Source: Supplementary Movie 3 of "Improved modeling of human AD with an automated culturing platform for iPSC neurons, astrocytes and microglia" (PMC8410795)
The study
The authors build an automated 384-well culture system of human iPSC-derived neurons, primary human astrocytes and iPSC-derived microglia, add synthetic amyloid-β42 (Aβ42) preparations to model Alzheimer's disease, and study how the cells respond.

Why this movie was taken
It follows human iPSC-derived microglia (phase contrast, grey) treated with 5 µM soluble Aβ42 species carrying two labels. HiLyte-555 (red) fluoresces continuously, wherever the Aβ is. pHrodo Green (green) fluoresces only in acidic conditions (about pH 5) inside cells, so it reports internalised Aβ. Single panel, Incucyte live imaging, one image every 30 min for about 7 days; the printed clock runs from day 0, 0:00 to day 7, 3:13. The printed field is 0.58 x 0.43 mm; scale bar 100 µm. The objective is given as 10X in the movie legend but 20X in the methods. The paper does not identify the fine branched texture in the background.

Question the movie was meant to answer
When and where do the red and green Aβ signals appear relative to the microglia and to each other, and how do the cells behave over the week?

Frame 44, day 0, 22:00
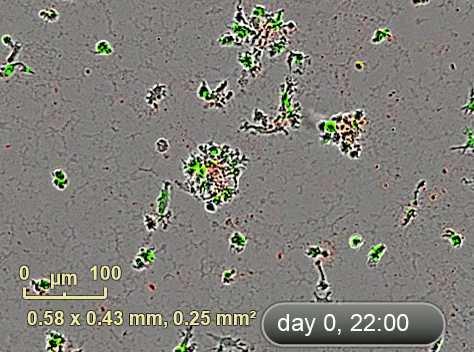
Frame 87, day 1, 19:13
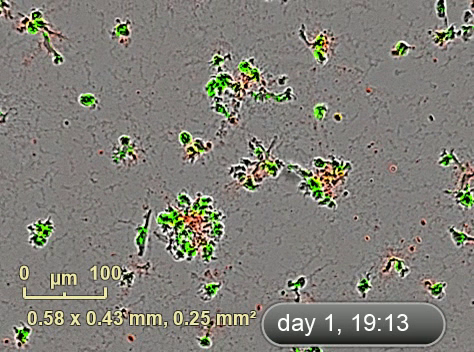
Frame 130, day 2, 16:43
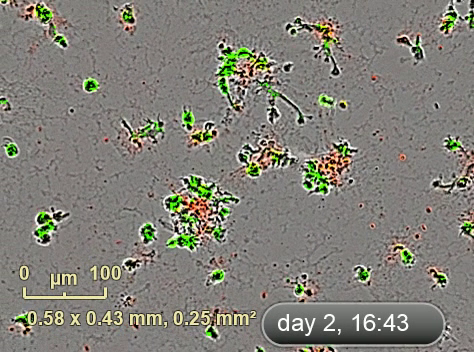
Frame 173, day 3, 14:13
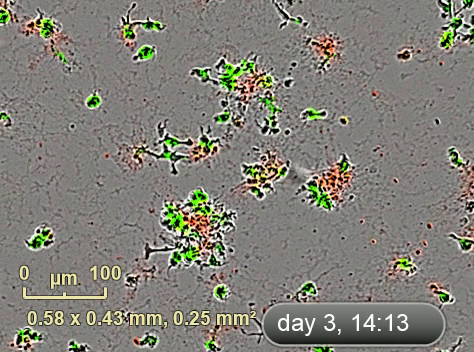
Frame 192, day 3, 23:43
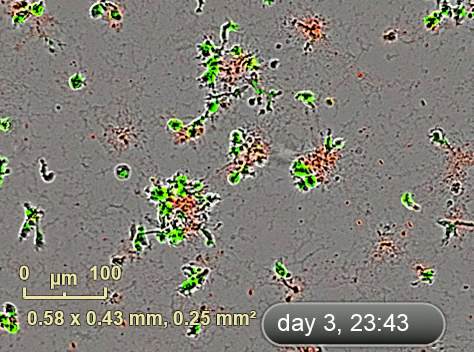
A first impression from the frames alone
Sites of small pHrodo-dim cells tend to become HiLyte deposits, while some pHrodo-bright residents leave no patch. Seen: the small cells at the later left and upper-right deposits show little pHrodo around day 1, 0:13 to 5:13, and acquire HiLyte fringes afterwards. By contrast, lone cells beside the fixed speck and at the lower left stay pHrodo-bright near one place for days without an evident HiLyte patch. The notes treat dim cells only as uneven uptake. Inference: Aβ that is poorly taken up or poorly acidified may end up deposited, dividing cells into builders and digesters. Display thresholds, few sites and later changes of occupant limit this.

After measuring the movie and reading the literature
Dim microglia do not predict amyloid deposits
Two brightly glowing microglia sat in one place for days without leaving amyloid beneath them, but among 17 small cell sites in one movie most bright sites left deposits too, so dimness did not reliably mark where amyloid would build up.

What cannot be tested comes first: no single cell was followed from day 0, raw channels are not available, no treatment changes acidity, and only this movie carries pHrodo. Sites were counted, not cells.

The claim was that small microglia with little acidic A-beta signal mark where red deposits form later, while bright residents leave nothing.

Part is seen. At 2 of 17 small sites, one beside the speck and one at upper left, bright green cells stay for days and red remains at the level of empty ground all week. When the upper-left cell shifts, the ground is bare. The occupant of the left deposit is dim.

The rest fails. The upper-right site is not dim, and has red by day 1; the authors' own fluorescence panels show this site 2 green at 6 h. At the left site faint red appears from about frame 31, just after a bright cell touched it and before the stated window. The lower-left group does gain red bodies.

Across sites, early green does not significantly predict later red (rho -0.30, n 16, p 0.25). That measure is biased, because deposit texture counts as cell. With green per fixed disc, rho is +0.02 early and -0.03 later. Five of 8 brighter sites carry late red.

Some results lean the other way. All 8 dimmer sites carry late red, and the three low-red sites are all bright; 8 of 8 against 5 of 8 is not significant (p 0.2, by hand), and sites were picked by long occupancy or a visible deposit, so dim cells that left no trace are missing. One peak-intensity setting gives rho -0.45, p 0.07. A moderate relation therefore stays possible. The strong correlation I first found (-0.66) came from a measure that loses yellow pixels.

Late in the movie, static dark bodies track red (rho 0.71), but beforehand the clean sites do not differ clearly, so a seeding remnant is not shown; the body may be the deposit.

Movie 1 also has resident bodies without red. Supplementary Fig. 8 shows cells gathering round an early red spot, and Supplementary Fig. 9 shows macrophages; neither compares dim and bright cells. The paper reports uptake before plaques. The nearest opened work outside it describes microglia that seed plaques, and uneven uptake. A division into builders and digesters is not supported, and digestion was never measured. What is left is a small lead from two sites.

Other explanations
1. Dim cells build, bright cells digest (first reader). For: left site; speck and NW; 8 of 8 dim sites with red. Against: 5 of 8 bright sites also have red; upper-right not dim; fixed-disc rho near zero; pHrodo shows acidic A-beta, not digestion; site selection favours it. About 15%. Missing test: tracking each cell in raw channels, with acidification changed.
2. An immobile phase-dark body (remnant or debris) seeds or holds the deposit. For: late static dark pixels track late red (rho 0.71, p 0.001); fewest late at speck (32) and NW (30) against 56 at LL and 81-216 elsewhere. Against: early static pixels predict late red only weakly (rho 0.40, p 0.11); early speck (56) and NW (52) exceed NEcell (37) and LL (51), and exceed blank (95th percentile 31), so the difference is not there beforehand; the body may be the deposit. Cell death not shown. About 15%.
3. Reverse order: occupants at an existing deposit look dim. For: faint red precedes frames 49-59 at the left site; later green vs existing red rho -0.48, p 0.06. Against: left occupant dim before red. About 15%.
4. Overlay artefact alone: yellow overlap made the spurious -0.66, but cannot explain bare ground at NW. A contributor only. Rivals can overlap.

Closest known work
Nearest opened: PMC8410795 (source): same field; uptake (green) precedes plaque (red); no per-site comparison. Left as new: only that 2 of 17 small sites hold bright residents with no patch.
PMC11621353 (opened, passages): microglia seed plaques in mice; its discussion proposes uptake, acidic concentration and release, perhaps by cell death. No live dim/bright comparison in the passages read.
PMC8140091 (opened, passages): mouse microglia with and without methoxy-XO4 differ about 10-fold in A-beta and in pHrodo-fibril uptake. Same: uneven uptake; differs: no local deposits.
PMC12997214 (opened, passages): digestive exophagy of ready-made aggregates; released A-beta may add to plaque growth.
PMC5515861 (search abstract only): A-beta-induced lysosomal dysfunction in primary microglia.
PMC8737330 (search abstract only): microglia carry A-beta into unaffected tissue.
No search result related one cell's early acidic signal to the deposit beneath it; the search was limited.

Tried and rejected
Registration to one frame, and a chain that slipped at 46 (corrected 11, 13). R-B as red (green contaminates it). G-R as green (yellow lost; spurious rho -0.66). Green/cell area as the sole measure (deposit texture inflates the denominator; fixed discs added). Time-median contrast for static bodies (live residents score high), replaced by pixels dark in at least 85% of frames. My earlier statement that clean sites hold almost no static body was too strong: it holds only late. Red under green cells cannot be measured from the overlay. Site S has no valid frames 47-60.

